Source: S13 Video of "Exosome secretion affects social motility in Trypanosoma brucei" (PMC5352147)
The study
The authors work with cultured procyclic (insect-stage) T. brucei, which can move collectively on semi-solid agar (social motility). They use inducible RNAi to silence genes and ask whether vesicles released by stressed cells influence how other parasites move.

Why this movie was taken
It is one of a set of mixed-colony tests. Wild-type cells, without a fluorescent label, were mixed with cells silenced for both SmD1 (a core protein of the spliced leader RNA particle) and Vps36 (a component of the ESCRT machinery, targeted in order to interfere with exosome release). The silenced cells express a histone 2-RFP fusion, so red marks them; silencing began about 2 days before plating. Single panel: grey image of the plate surface with the red channel overlaid. Time-lapse at room temperature, 114 frames; the printed clock runs from 00:00 to 20:43 hrs (about 11 min per frame). Scale bar 500 µm. The mixing ratio is not stated for this movie.

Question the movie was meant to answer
How does the mixed colony behave on the agar over time, and where are the red silenced cells relative to the unlabelled wild-type cells?

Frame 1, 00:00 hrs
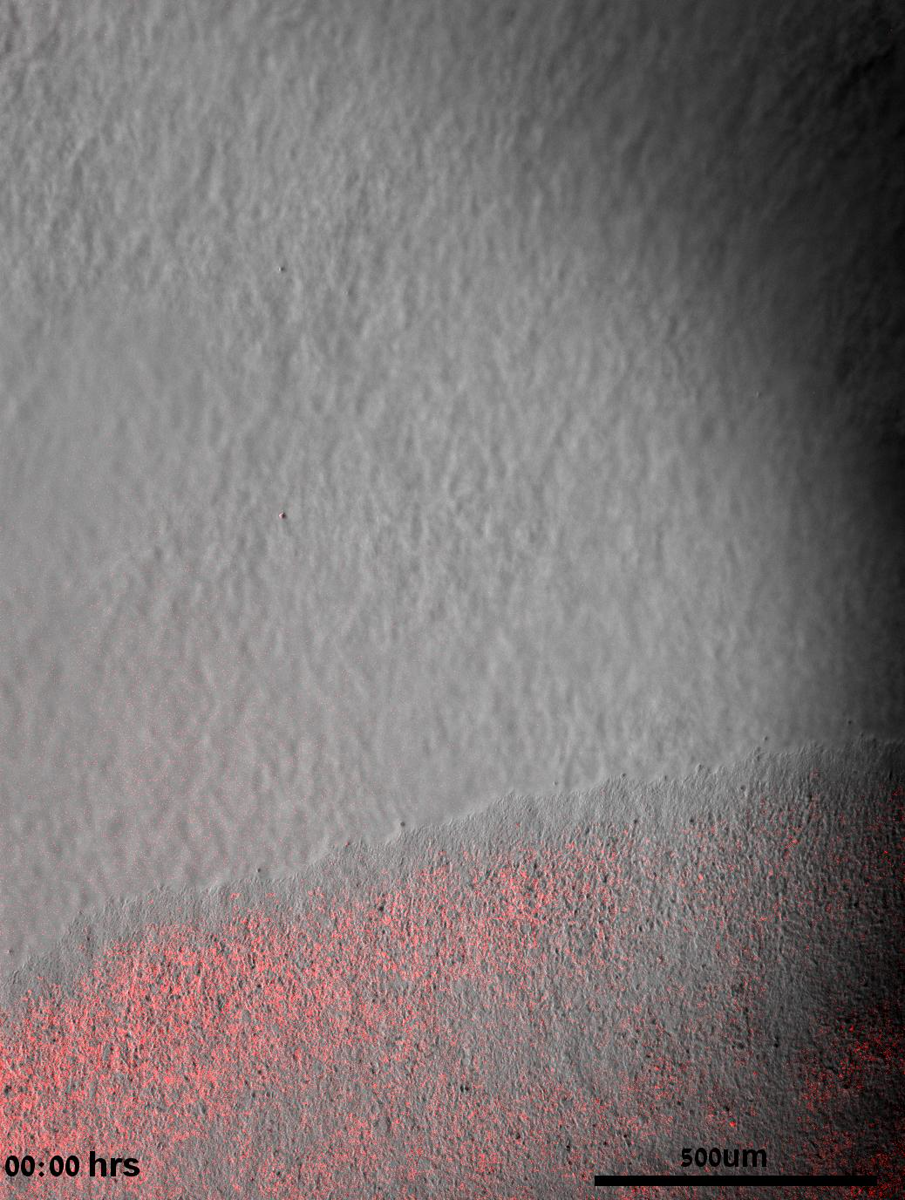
The system is a community of procyclic *T. brucei*, the tsetse-midgut stage, living in a thin film of fluid on semi-solid agar. Each cell swims by beating a flagellum attached along its body. In other work, dividing parasites on such plates crowd at the colony rim, then advance together as multicellular projections that sense and avoid neighbouring groups.

Here, unlabelled wild-type cells share the colony with cells silenced for SmD1 and Vps36. Losing SmD1 disturbs the spliced leader RNP needed for trans-splicing of every mRNA, a stress expected to alter vesicle release. Vps36 belongs to ESCRT-II, which helps form the intraluminal vesicles released as exosomes, so its loss should blunt that output. The mixture therefore asks whether stressed cells still affect their neighbours' movement when exosome release is impaired.

At time zero the colony forms a dense lawn with a slightly scalloped front and no long projections, facing apparently uncolonised agar. Histone-RFP nuclei are abundant but patchy behind the front, while the outermost rim, roughly 50–150 µm deep, has few. Wild-type cells probably dominate that rim, perhaps because silenced cells move or grow less well, though dim or out-of-focus RFP could contribute. One frame cannot show whether the populations are actively separating.

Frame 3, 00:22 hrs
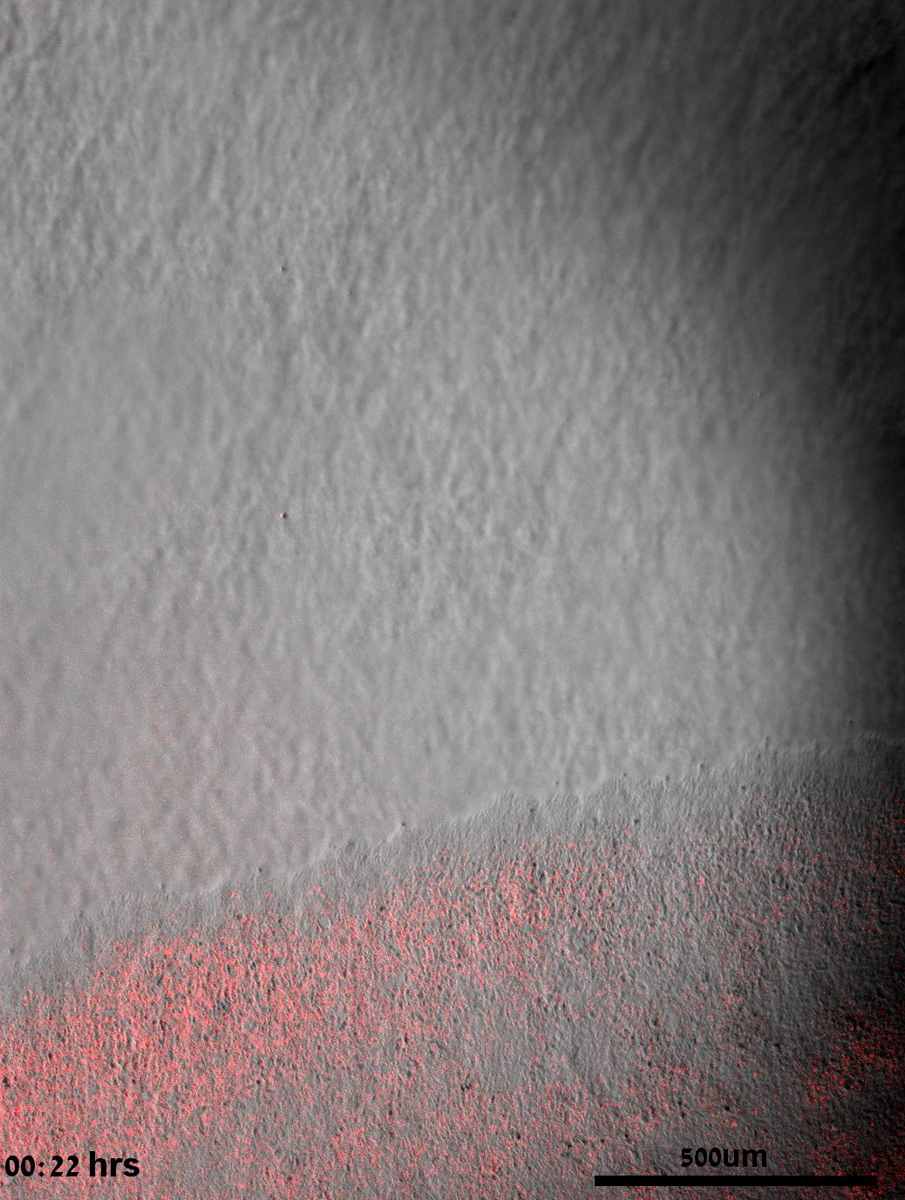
The colony holds its position over these 22 minutes: the scalloped front stays in register with the same specks on the agar, and no projection starts. Group advance is either not yet under way here or too slow to resolve at this interval.

Behind the front, the fine pattern of histone-RFP nuclei reshuffles from frame to frame while the larger dense and sparse patches stay put. This fits cells moving locally without net transport, though 11-minute sampling cannot follow individuals.

The RFP-poor rim also persists. Procyclic cells in liquid can swim several micrometres per second, so freely mixing silenced cells should have had time to cross it. Something probably limits that exchange, such as crowding, weaker motility of the silenced cells or a response to neighbours. The separation is being maintained, but it is not visibly increasing.

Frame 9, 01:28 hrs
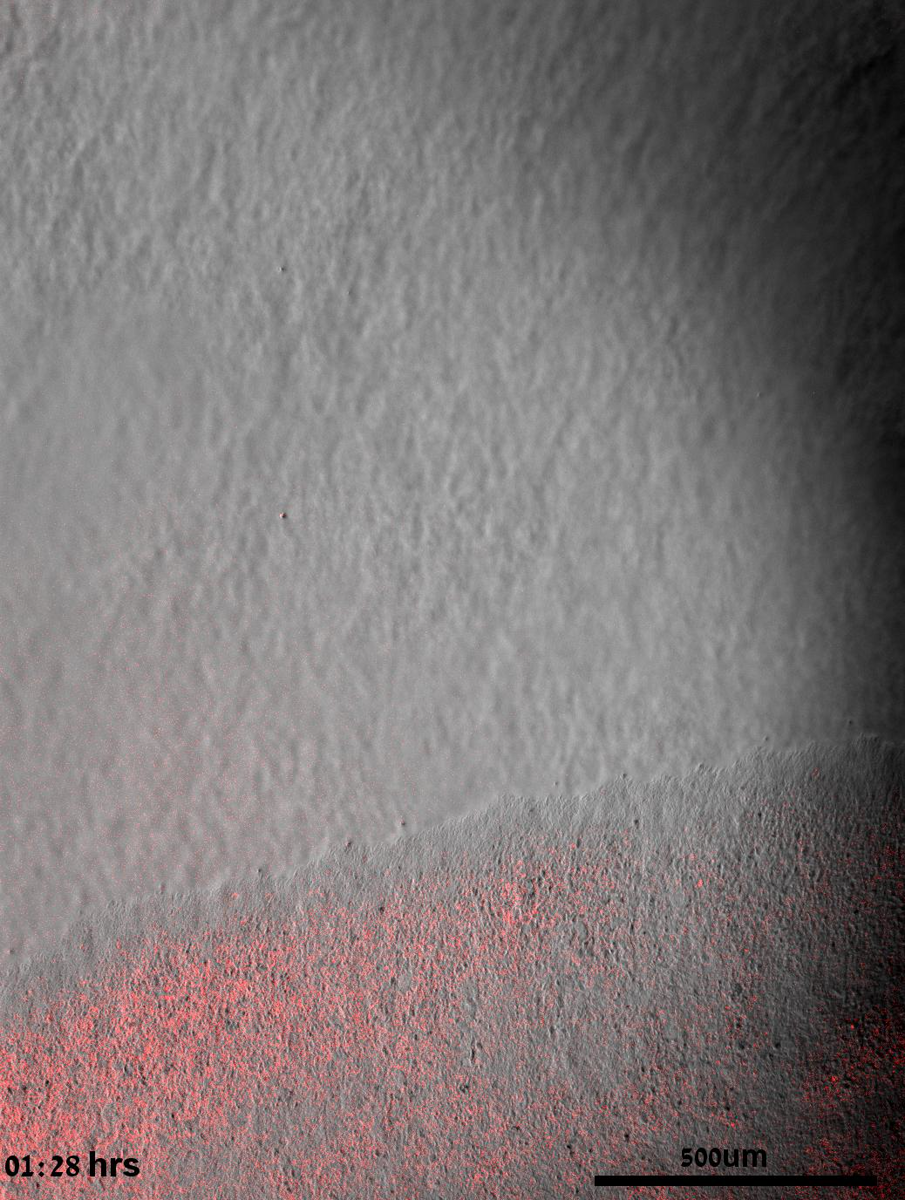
The two populations are already beginning to separate, although the colony is not expanding as a group. Over these 66 minutes its front keeps the same shallow contours beside the same specks on the agar, with no projection forming. Behind it, the outer border of the histone-RFP population slips back by some 15–20 µm, less than one cell length, along both the left and central front. The shift is small but builds steadily from frame to frame, and the coarse-textured lawn that holds the silenced cells recedes with it, so fading RFP alone is an unlikely cause.

Cells keep rearranging locally: the fine pattern of nuclei changes between frames, while the larger RFP-rich and RFP-poor territories remain recognisable.

The rim is therefore deepening by replacement or loss of silenced cells, not by outward advance. Whatever moves cells locally is not yet being turned into coordinated migration. Low pressure from cell growth at room temperature, the surface film confining the edge, a repellent gradient that has not yet built up, or signals from stressed neighbours could each explain this; nothing here distinguishes them.

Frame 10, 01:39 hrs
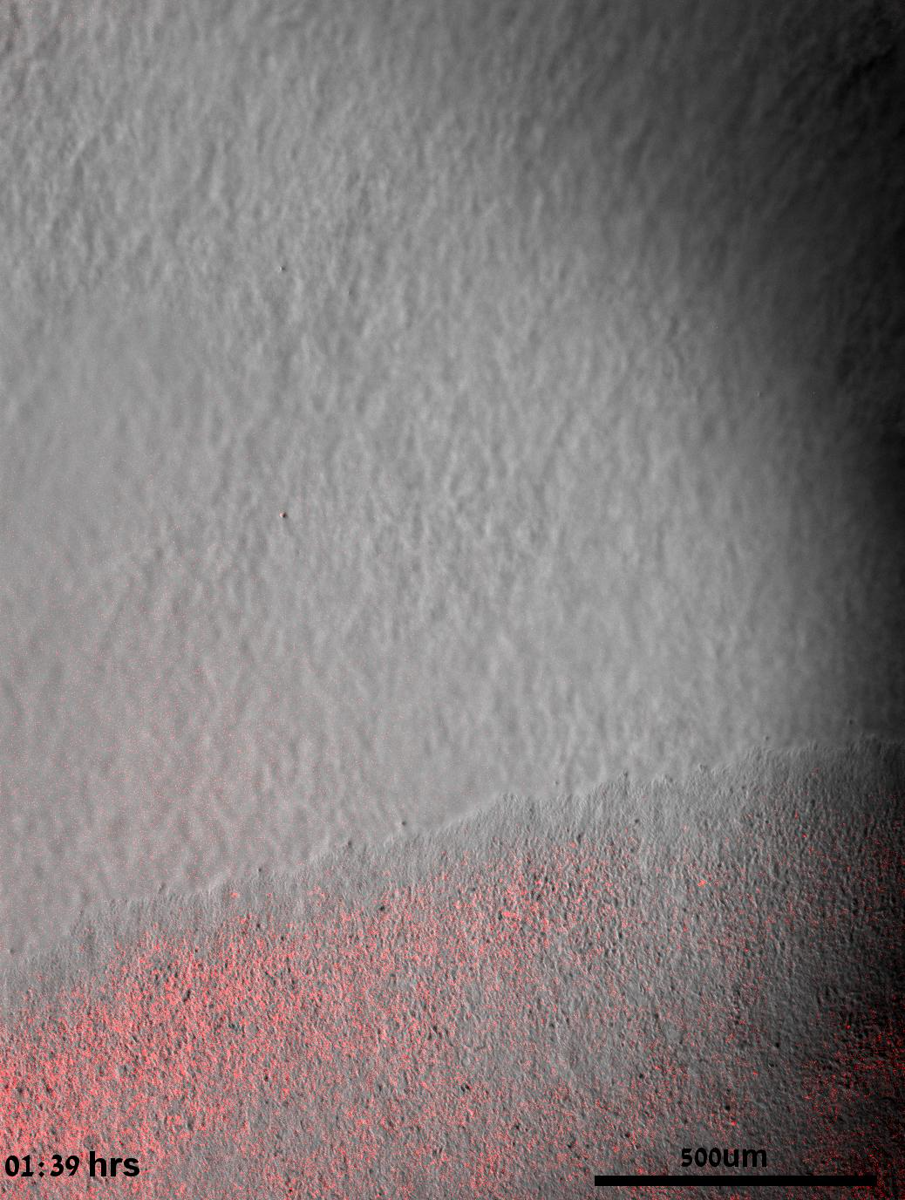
The mixed community shows no resolvable change over these 11 minutes: the front keeps its contour beside the same agar specks, and no group of cells pushes outward. Silenced cells neither invade the RFP-poor rim nor visibly withdraw from it. The slow recession of their border amounts to only a few micrometres in one interval, which is within frame-to-frame flicker.

A few small RFP-positive groups lying just ahead of the main silenced population stay in place, with nearly the same outlines, while finer detail around them changes. This refines the earlier picture of local reshuffling: some silenced cells are probably held in crowded or adherent patches, or swim poorly, although cells could also be exchanging within a patch that persists.

The rim is therefore not strictly closed to silenced cells, but exchange across it looks slow. This fits weak mixing and needs no active repulsion; an ongoing response to neighbours remains possible.

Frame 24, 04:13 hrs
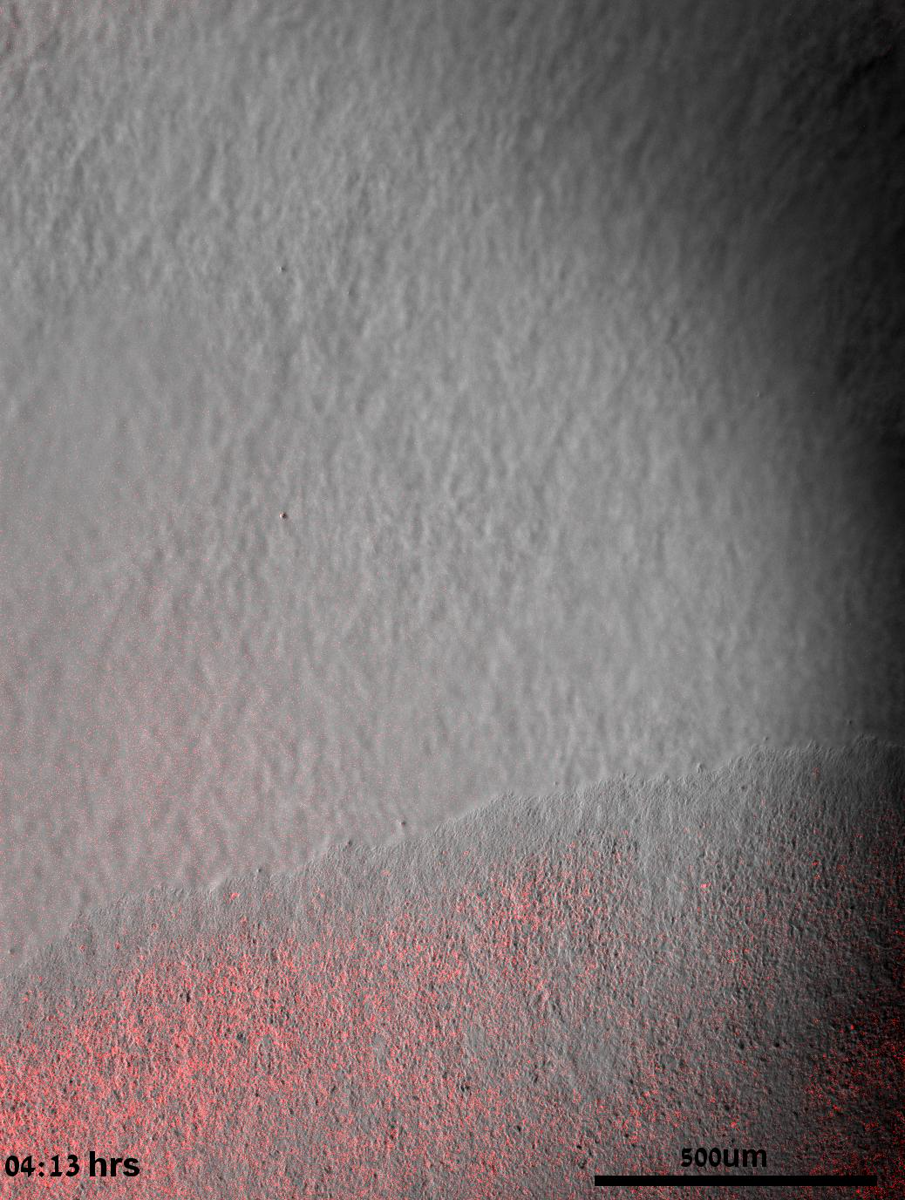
The two populations keep separating, slowly and steadily, within a colony that still does not advance. The outer front keeps its scallops beside the same agar specks, but since 01:39 the outer border of histone-RFP nuclei has slipped back by another 25 µm or so on the left flank and about 50 µm along the centre, with no clear pause.

That is roughly 10–20 µm per hour, a cell length per hour at most and far below swimming speed, so it reflects a small net bias rather than flight. Wild-type cells probably accumulate in the rim, mainly by moving there, since procyclic cells on plates divide only about once a day (PMC8807625), and displace silenced cells inward. One small RFP-poor clearing in the central lawn drifts roughly 100 µm away from the front, which also suggests that cells there are being carried inward; silenced cells may also withdraw or die.

Fading RFP could exaggerate the shift, but the coarse texture of the silenced lawn recedes in parallel, by about 15 µm on the left and 35 µm in the centre. Small RFP-positive groups stranded in the rim stay in place, suggesting that some silenced cells are stuck or weakly motile. Active repulsion remains unproven.

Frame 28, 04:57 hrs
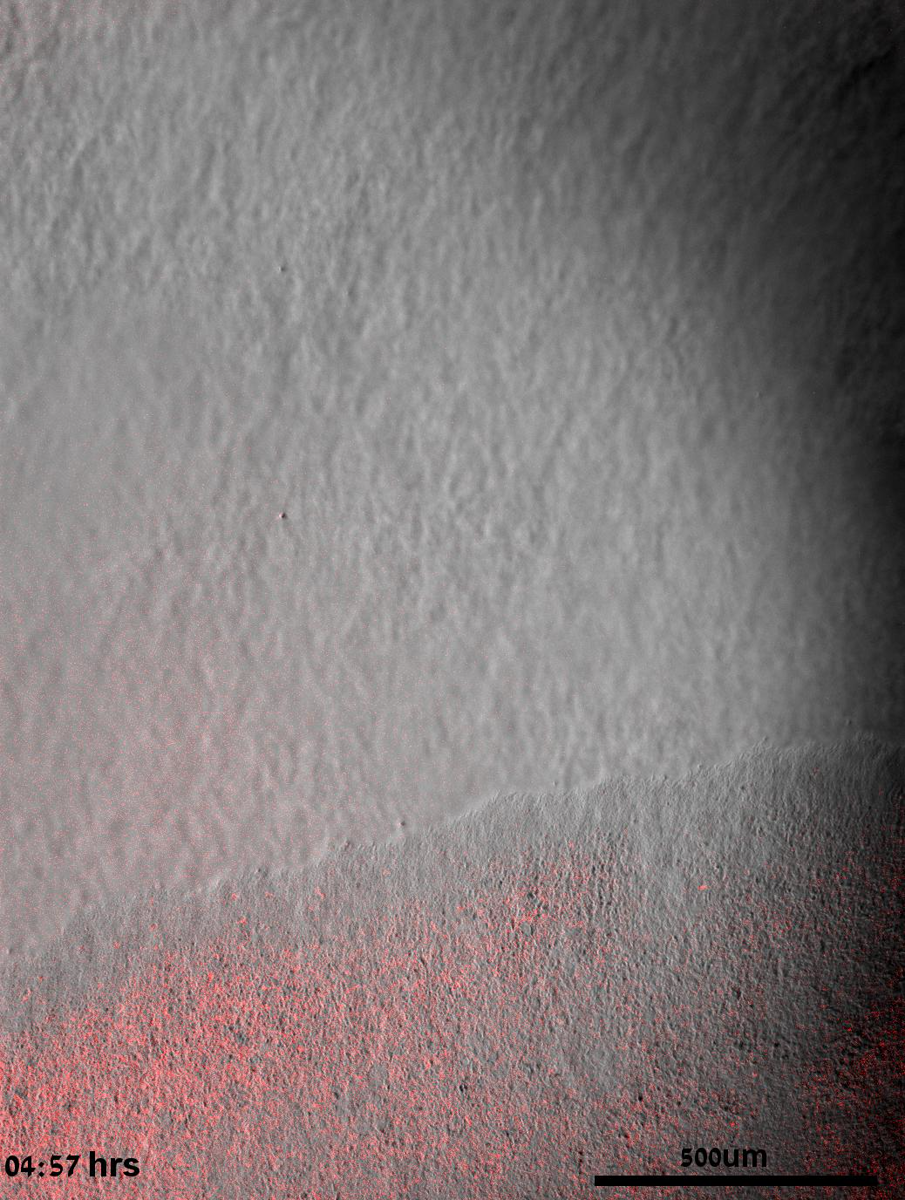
The wild-type-rich rim is still deepening, by less than a cell length in these 44 minutes on the left flank and by about one along the centre, and the colony as a whole hardly advances. The outer front keeps its scallops beside the same agar specks to within a few micrometres. Behind it, scattered histone-RFP nuclei thin out, and the border of the silenced population slips back by roughly 5–10 µm on the left and 20–25 µm along the centre, so separation is uneven but not confined to one flank.

A rim that deepens without the front moving points to replacement or loss of silenced cells there, probably as wild-type cells fill the space by movement or division. In the centre the coarse texture of the lawn recedes less than its RFP, by under 10 µm, so some fading or a thinning mixture probably contributes; RFP also looks a little weaker in the central patch. Stranded RFP-positive groups in the rim flicker in brightness but keep their places, again suggesting that some silenced cells are poorly motile or held fast. Nothing here requires directed repulsion.

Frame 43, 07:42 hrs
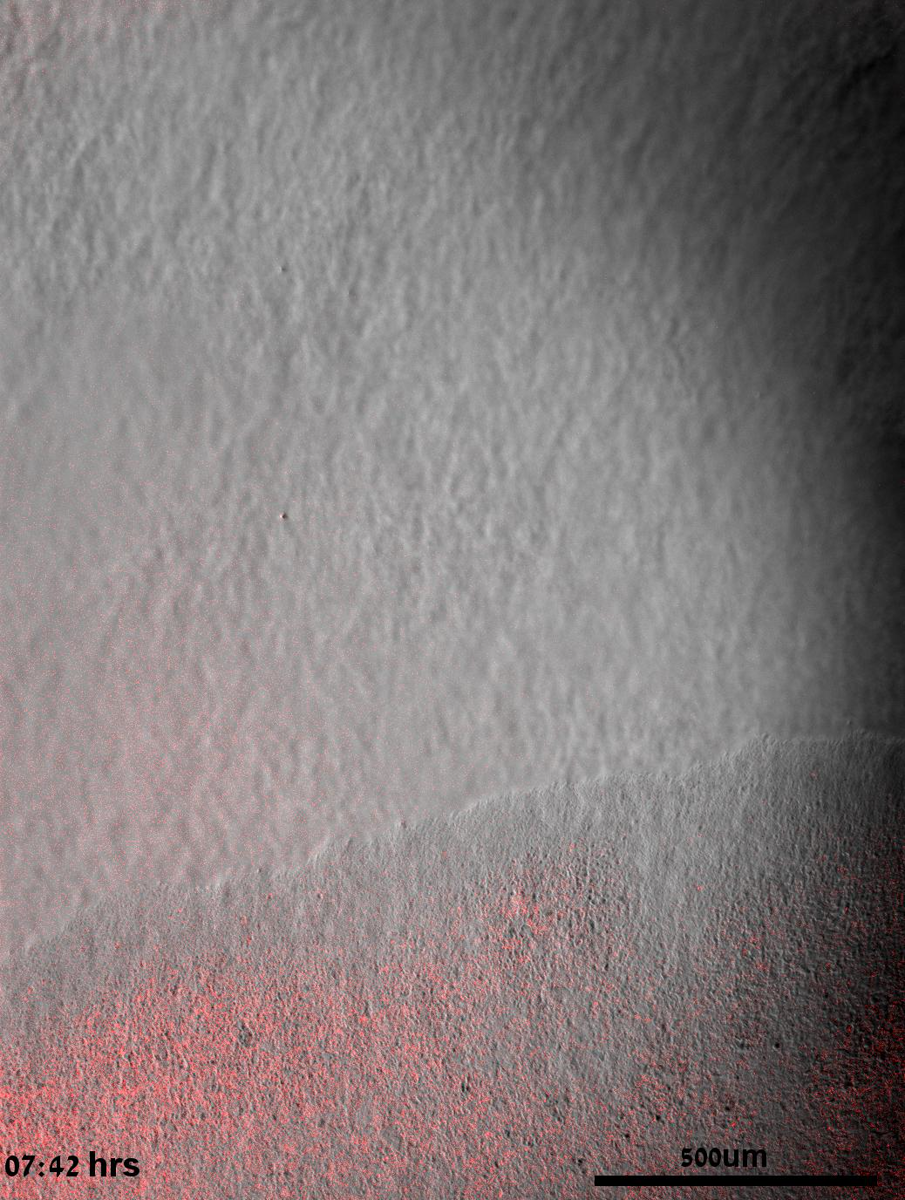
The wild-type-rich zone keeps widening, and the front has begun a barely perceptible creep. Averaged along the edge it gains only about 10 µm in nearly three hours, most on the far left flank and centre, where its scallops smooth out, and no projection forms. On the left flank the dense silenced population begins about 25 µm farther back, with the retreat slowing towards the end.

The larger change is in the centre, where the border slips back by about 45 µm and silenced cells thin out from the outskirts of their patch, leaving a compact RFP-bright core in a coarse-textured island of lawn, surrounded by sparsely labelled, finer lawn. Cells in this core probably adhere or swim poorly, while looser neighbours are displaced, outgrown or die.

RFP weakens mainly in the centre and the patch, while the deepest silenced cells on the left keep most of their signal. Uniform fading therefore cannot be the whole explanation, although bleaching or declining reporter expression may exaggerate the local losses. Several stranded groups in the rim are dimmer but keep their places, and one bright group close to the front is gone. Slow exclusion fits, without requiring directed repulsion.

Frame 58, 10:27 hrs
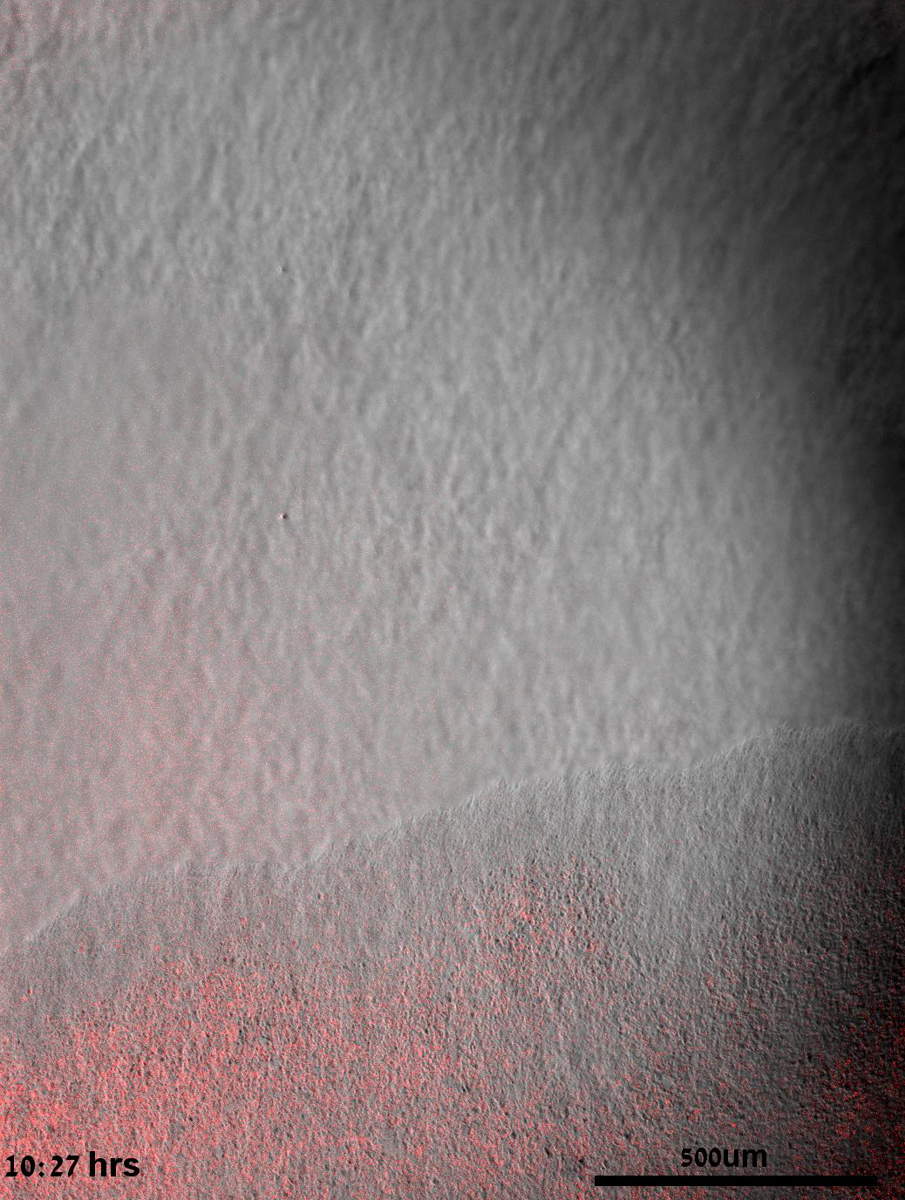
The colony now creeps outward faster, led by its wild-type-rich rim. Measured against unmoved agar specks, the front gains roughly 10–30 µm in under three hours, about twice its previous pace, unevenly and with no long projection. This is far below swimming speed, so growth or accumulating cells probably push the edge of the fluid film outward. The rim shows fine striations running toward the edge, which suggests cells or small groups aligned outward.

Silenced cells do not follow. On the left flank, the border of the dense histone-RFP population stays almost in place, so the rim now deepens mainly because its outer edge moves, whereas earlier the silenced cells thinned from behind. In the centre, labelled nuclei around the core become dimmer and sparser, but the coarse-textured island and a small bright cluster within it keep their position. Cells there therefore seem to stay while their RFP declines, which fits a poorly moving or adherent group.

A small RFP-free gap within the left silenced population also persists in the same place, so parts of this lawn are slow to rearrange even though finer detail keeps changing. Poor motility or growth of silenced cells would explain the lag without repulsion.

